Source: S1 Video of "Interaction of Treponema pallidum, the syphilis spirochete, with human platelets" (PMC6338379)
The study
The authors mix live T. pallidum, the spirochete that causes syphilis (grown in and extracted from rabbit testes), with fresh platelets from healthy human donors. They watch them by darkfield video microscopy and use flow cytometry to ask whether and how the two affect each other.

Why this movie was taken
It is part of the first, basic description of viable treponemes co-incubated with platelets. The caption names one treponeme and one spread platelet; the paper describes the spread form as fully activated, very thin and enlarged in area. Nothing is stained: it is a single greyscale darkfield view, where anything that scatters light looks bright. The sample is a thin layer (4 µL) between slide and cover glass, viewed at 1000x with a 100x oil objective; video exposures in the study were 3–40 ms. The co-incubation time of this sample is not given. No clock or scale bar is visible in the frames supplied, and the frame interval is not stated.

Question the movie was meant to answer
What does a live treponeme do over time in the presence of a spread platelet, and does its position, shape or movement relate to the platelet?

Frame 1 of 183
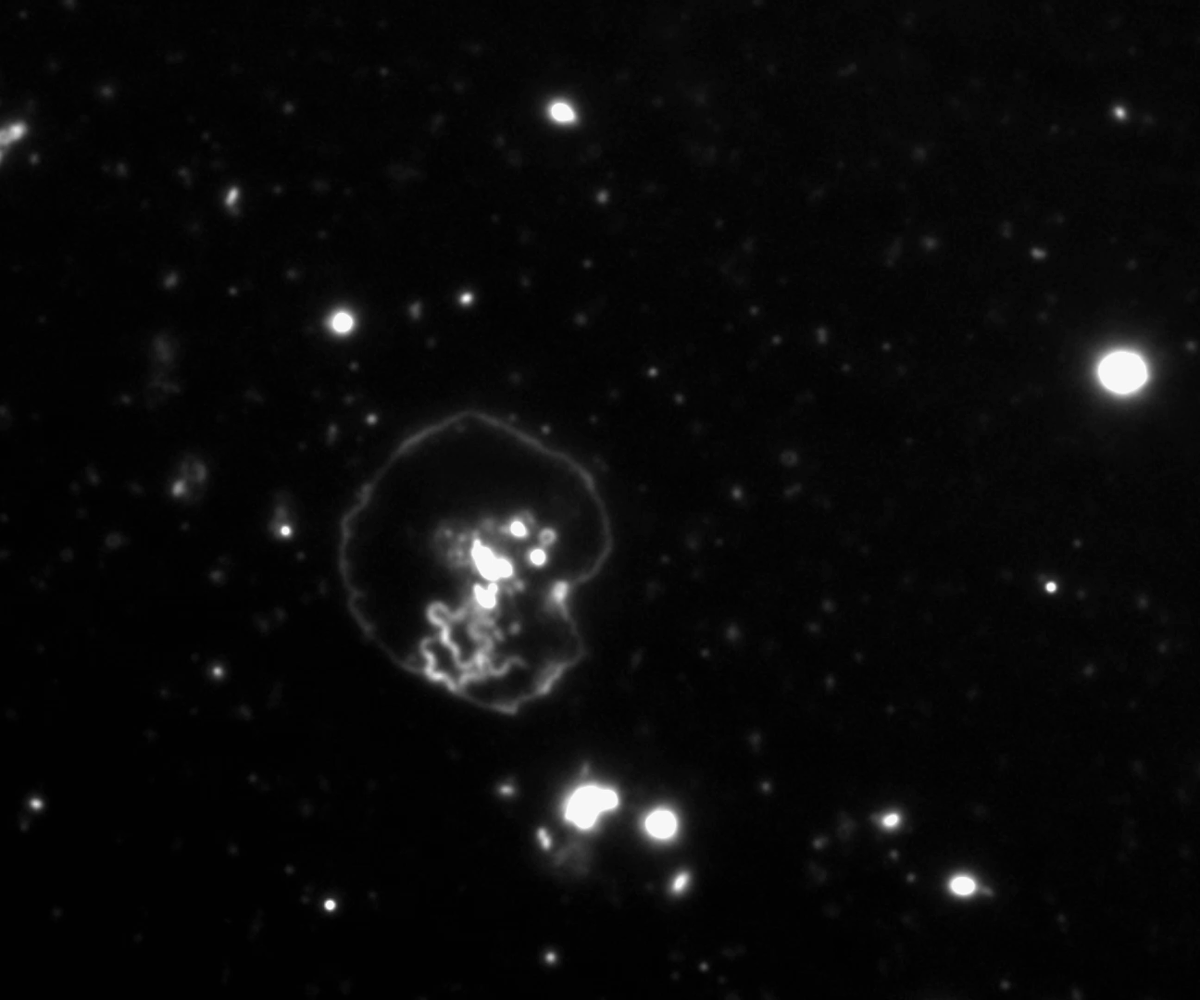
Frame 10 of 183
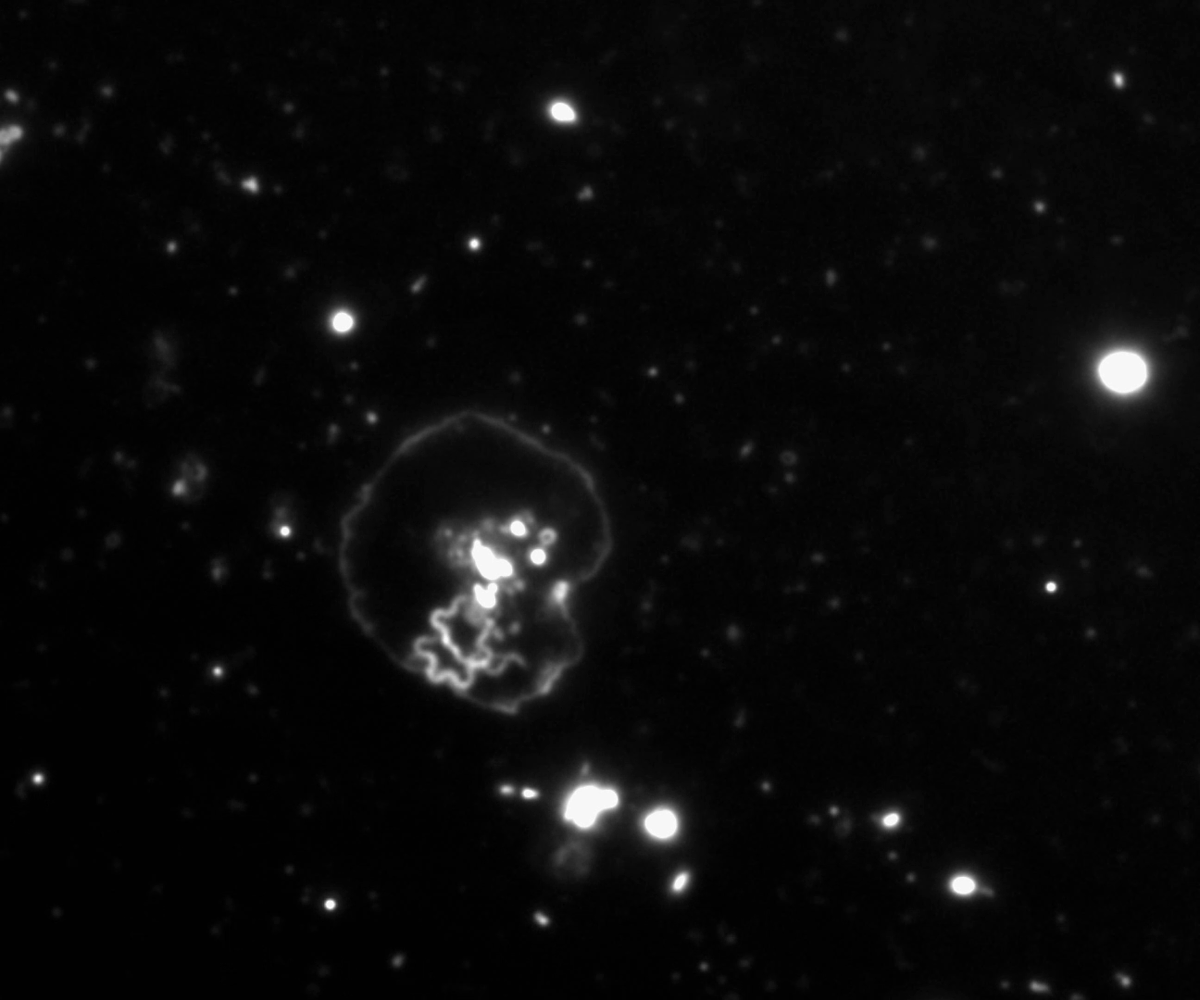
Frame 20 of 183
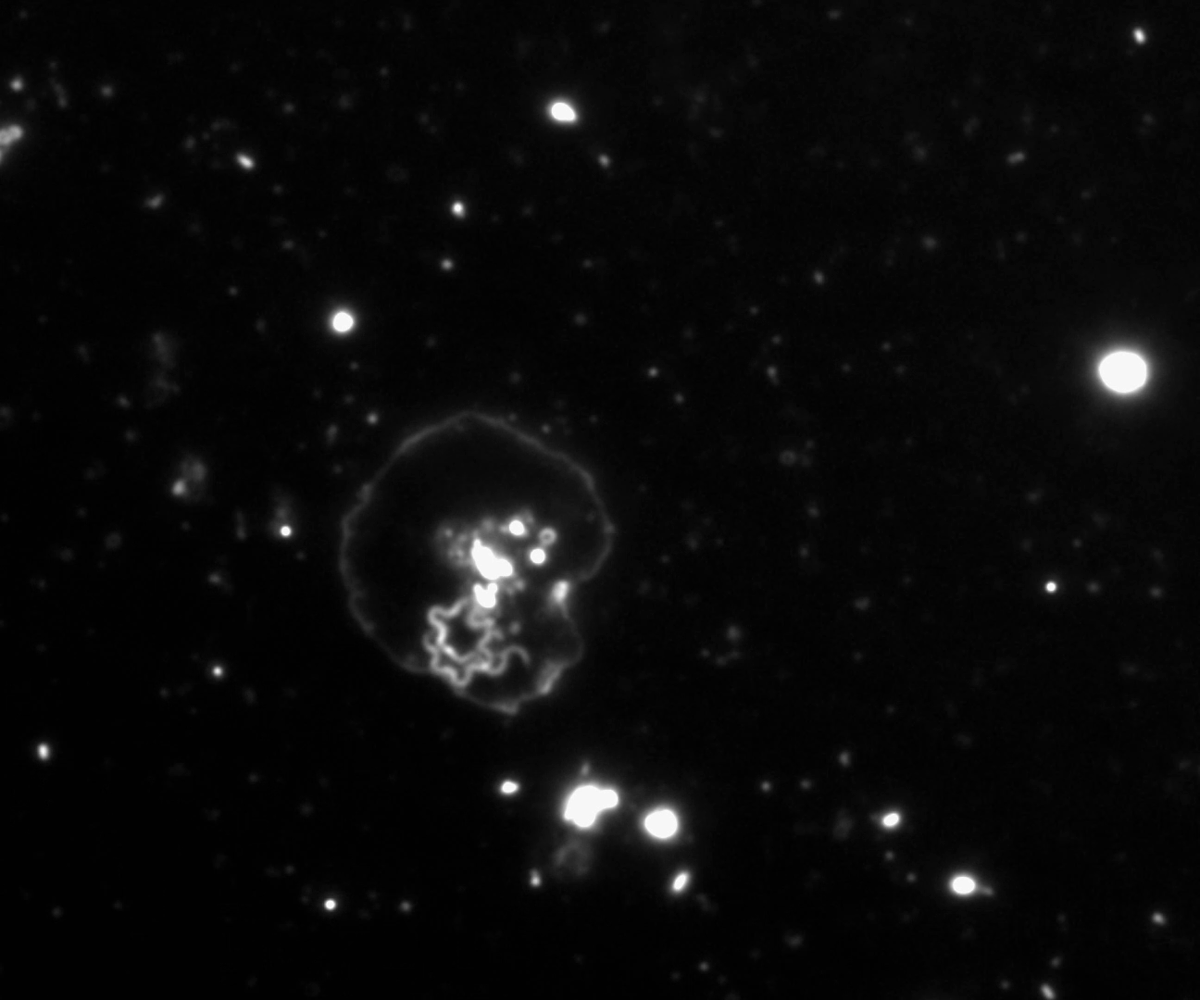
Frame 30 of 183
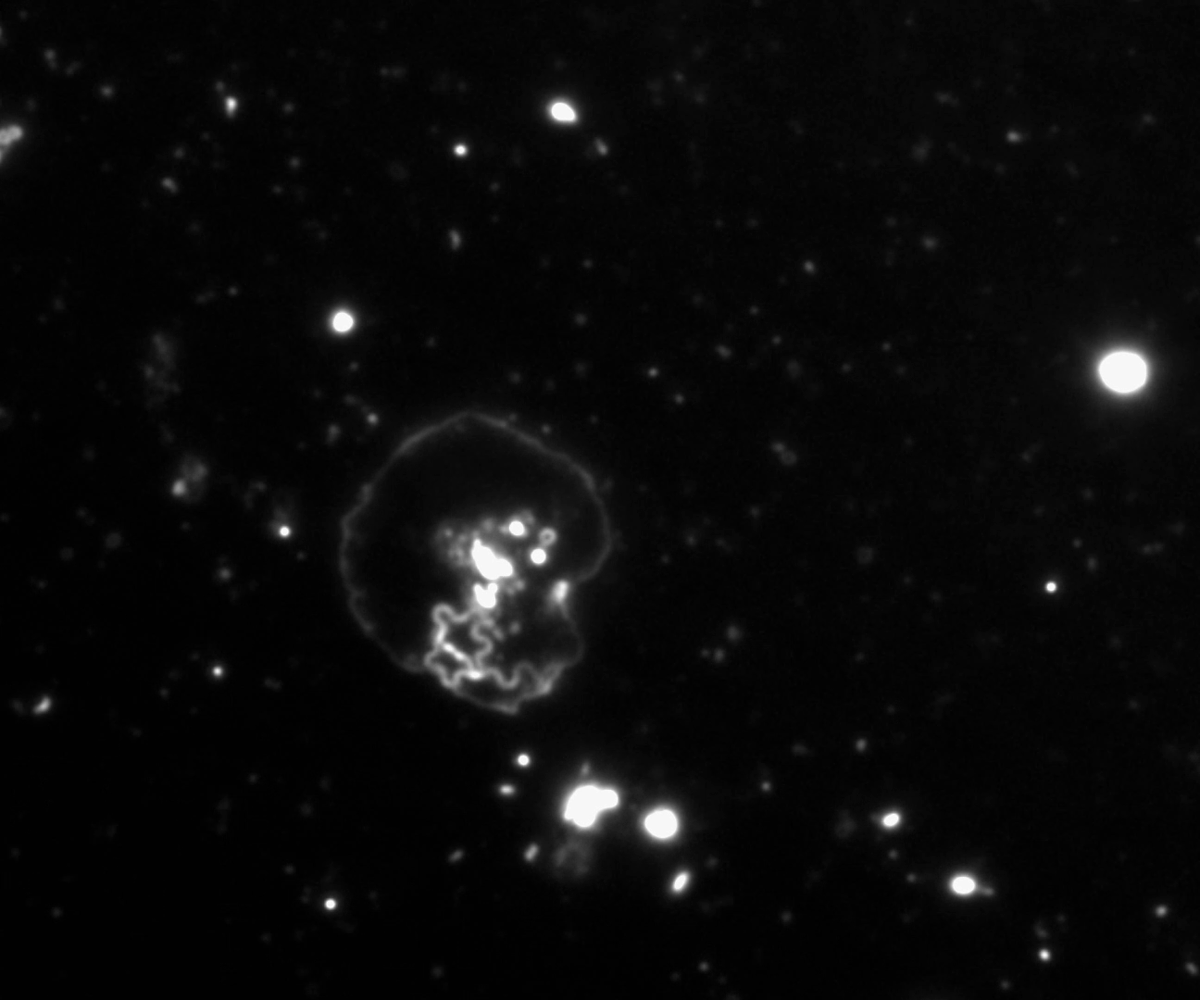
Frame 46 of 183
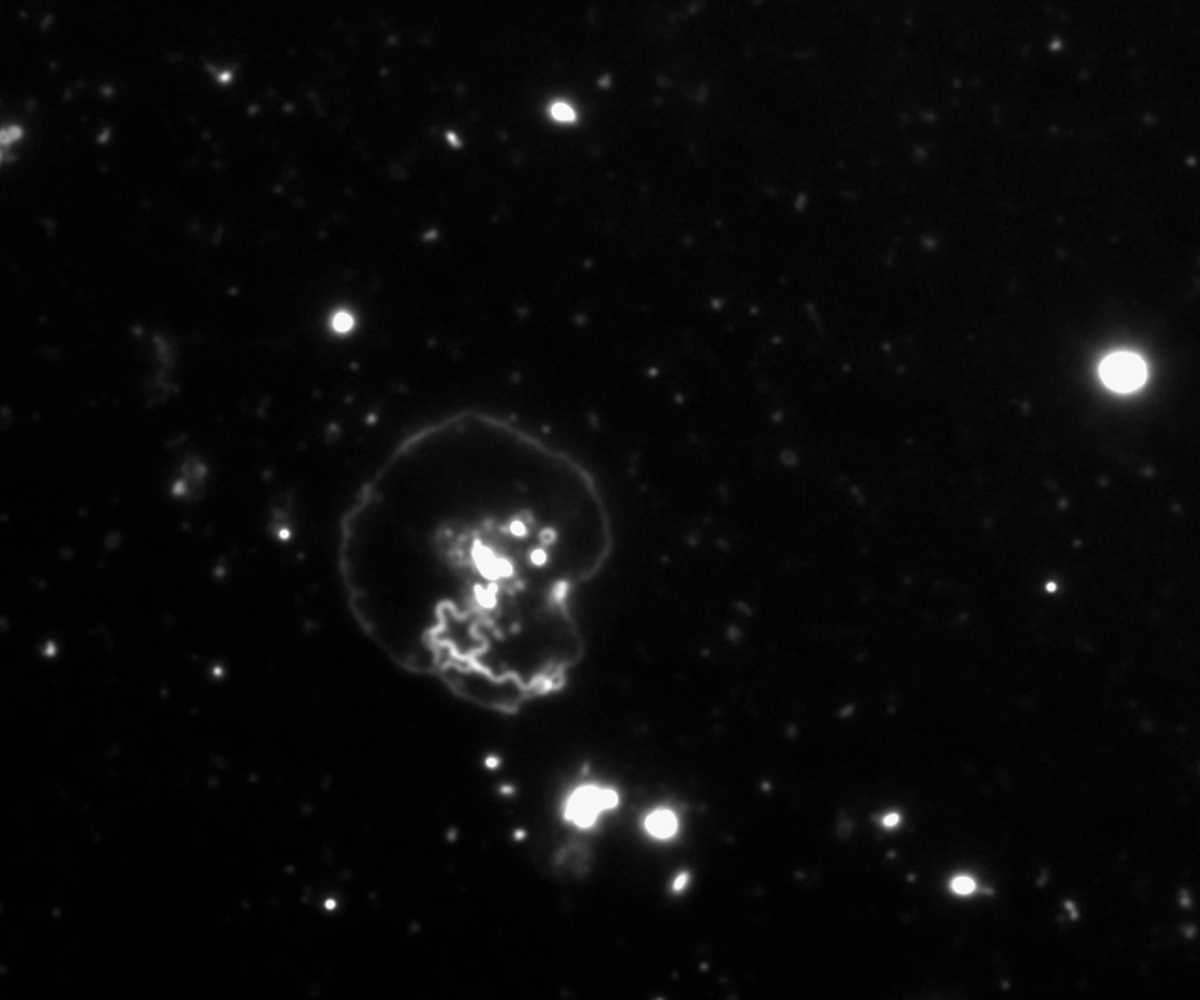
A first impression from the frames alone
The treponeme bows out against a field-wide drift that the notes read as random jostling. Seen: several loose particles move persistently the same way for most of the movie. Their direction is from the bacterium's side of the platelet toward its opposite pole. One passes the platelet on the core-side flank and another passes on the notched flank (about frames 10-164). More particles below the platelet (about frames 114-181) and at the far side of the field drift the same way, while large stuck bodies and the platelet stay still. The treponeme's middle moves the opposite way, from over the lamella to outside the lower margin, and stays bowed there. Established: a limp tethered filament should stream downstream. Inference: simple carriage by the drift cannot explain the sweep or the sustained bow. Active bending, stored elastic stress or glass contact must outweigh the flow at the cell's height. This weakens the notes' suggestion that thermal drift moved the middle.

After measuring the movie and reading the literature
Platelet-held syphilis bacterium bows out against the current
In one recording, loose particles drift steadily one way at roughly 3 µm/s while one syphilis bacterium held to a platelet uncoils, partly in two sudden steps, into an arc bulging the opposite way, so the current did not carry it there; what did is untested.

Untested first: no reversed flow, no dead cell, no known flow at the cell's exact height and no measured stiffness are available, and my one test for active rotation found no peak. What follows is one cell, one uncoiling, one drift direction.

A syphilis treponeme lies coiled on a spread platelet and, in about six seconds, comes to bulge beyond the platelet's lower edge. The first reader said loose particles drift the other way. That is right. About 79 of 183 frames are distinct and the stage is still. Of 197 free-particle tracks, 188 go up the image, at 4.1±0.2 px per distinct frame, in all sectors, time bins and brightness bins. By Fig 1's clock and bar this is roughly 3 µm/s. Meanwhile the treponeme's area outside the lower margin rises from nothing to about 3,500 pixels as the coil empties.

It is not a steady sweep. The right half steps out at frames 80-83. The left half waits about two seconds, then moves 2-2.7 µm between frames 151 and 154 while particles move normally. Nor is all motion upstream: the right side moves back in with the drift by frame 181.

The interpretation is partly supported. Carriage by the drift is contradicted as cause of the net outward motion. Release of coil length by an elastic, held cell is my preferred reading. Motor bending, stored stress and glass contact are not separated. The drift alone does not rule out jostling of a held elastic cell; the concerted step argues against it, but was not simulated. In S2, treponemes coil and extend with almost no drift, so flow is not needed. Whether drag of about 0.1 pN matters depends on a stiffness I could not source.

The source paper already tells most of the story. Fig 1 is this cell: it alternates coiling and extending, is coiled again at 28.77 s, and later stays attached by both tips for 18 minutes. So the 'sustained' bow is one stroke of a reported cycle. S4's first clip shows the same cell bowed in the same drift direction, which is persistence, not an independent repeat. The paper also reports bound treponemes withstanding plasma currents. Figs 2, 3, 5-7 and the supplementary figures were not opened. Left as new is small: the bow faces a measured drift, and the uncoiling came in two abrupt steps. Reversed flow and non-motile cells held at both ends would decide the cause.

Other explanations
1. Carriage by the drift as cause of the net outward motion: contradicted by direction in 188 of 197 tracks and all 12 sectors; about 3%. It may contribute to the late inward motion of the right side.
2. Random jostling acting on a held elastic cell: about 10%. The drift does not exclude it; the first reader's inference overstates this. A concerted 32-43 px step of half the cell is poorly explained by it, but I did not simulate it.
3. Glass contact as main cause: about 10%, not testable in one focal plane.
4. Flow-sensing or upstream response: about 2%; one flow direction only, and the cell coils back later (Fig 1).
5. Local eddy beside the platelet or reversed flow at the cell's height: about 5%. All 5 tracks within 180 px of the platelet centre and all 9 tracks near the arc go up, but height is unknown.
6. Splice or repeated-frame artefact: rejected for the motion; blended frames limit timing.

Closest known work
Nearest, opened: PMC6338379 (source). Same: this cell, its coil/extend cycle, two-tip hold, resistance of bound treponemes to plasma flow. Left as new: that the bow faces a measured drift, and that this uncoiling went in two abrupt steps (1 cell).
PMC13720188 (T. pallidum behaviours on human epithelial cells): opened by keyword only; no relevant match on bowing or flow found.
Seen only as search results, not opened: PMC2408724 and PMC2542414 (Borrelia held to vessel walls in blood flow), PMC11790277 (T. pallidum adhering to and activating platelets). Same theme of attachment; I make no claim on their details. Harman et al., cited by the source, was not found by my search and not read.

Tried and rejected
Stage drift, splice and place- or brightness-dependent flow were tested and do not explain it. The flow measure gave near zero in S2, S3 and S5 and a clear rightward drift in S6, so it does not always find drift and can find another direction. Speed from five-frame subsampling depends on linking radius (main -3.2 to -11.6, S4 -3.8 to -10.5 px per five frames), so only direction is used there. Rotation from strand wobble: no usable peak. A stiffness argument that flow is negligible was dropped because it depends on an assumed value.

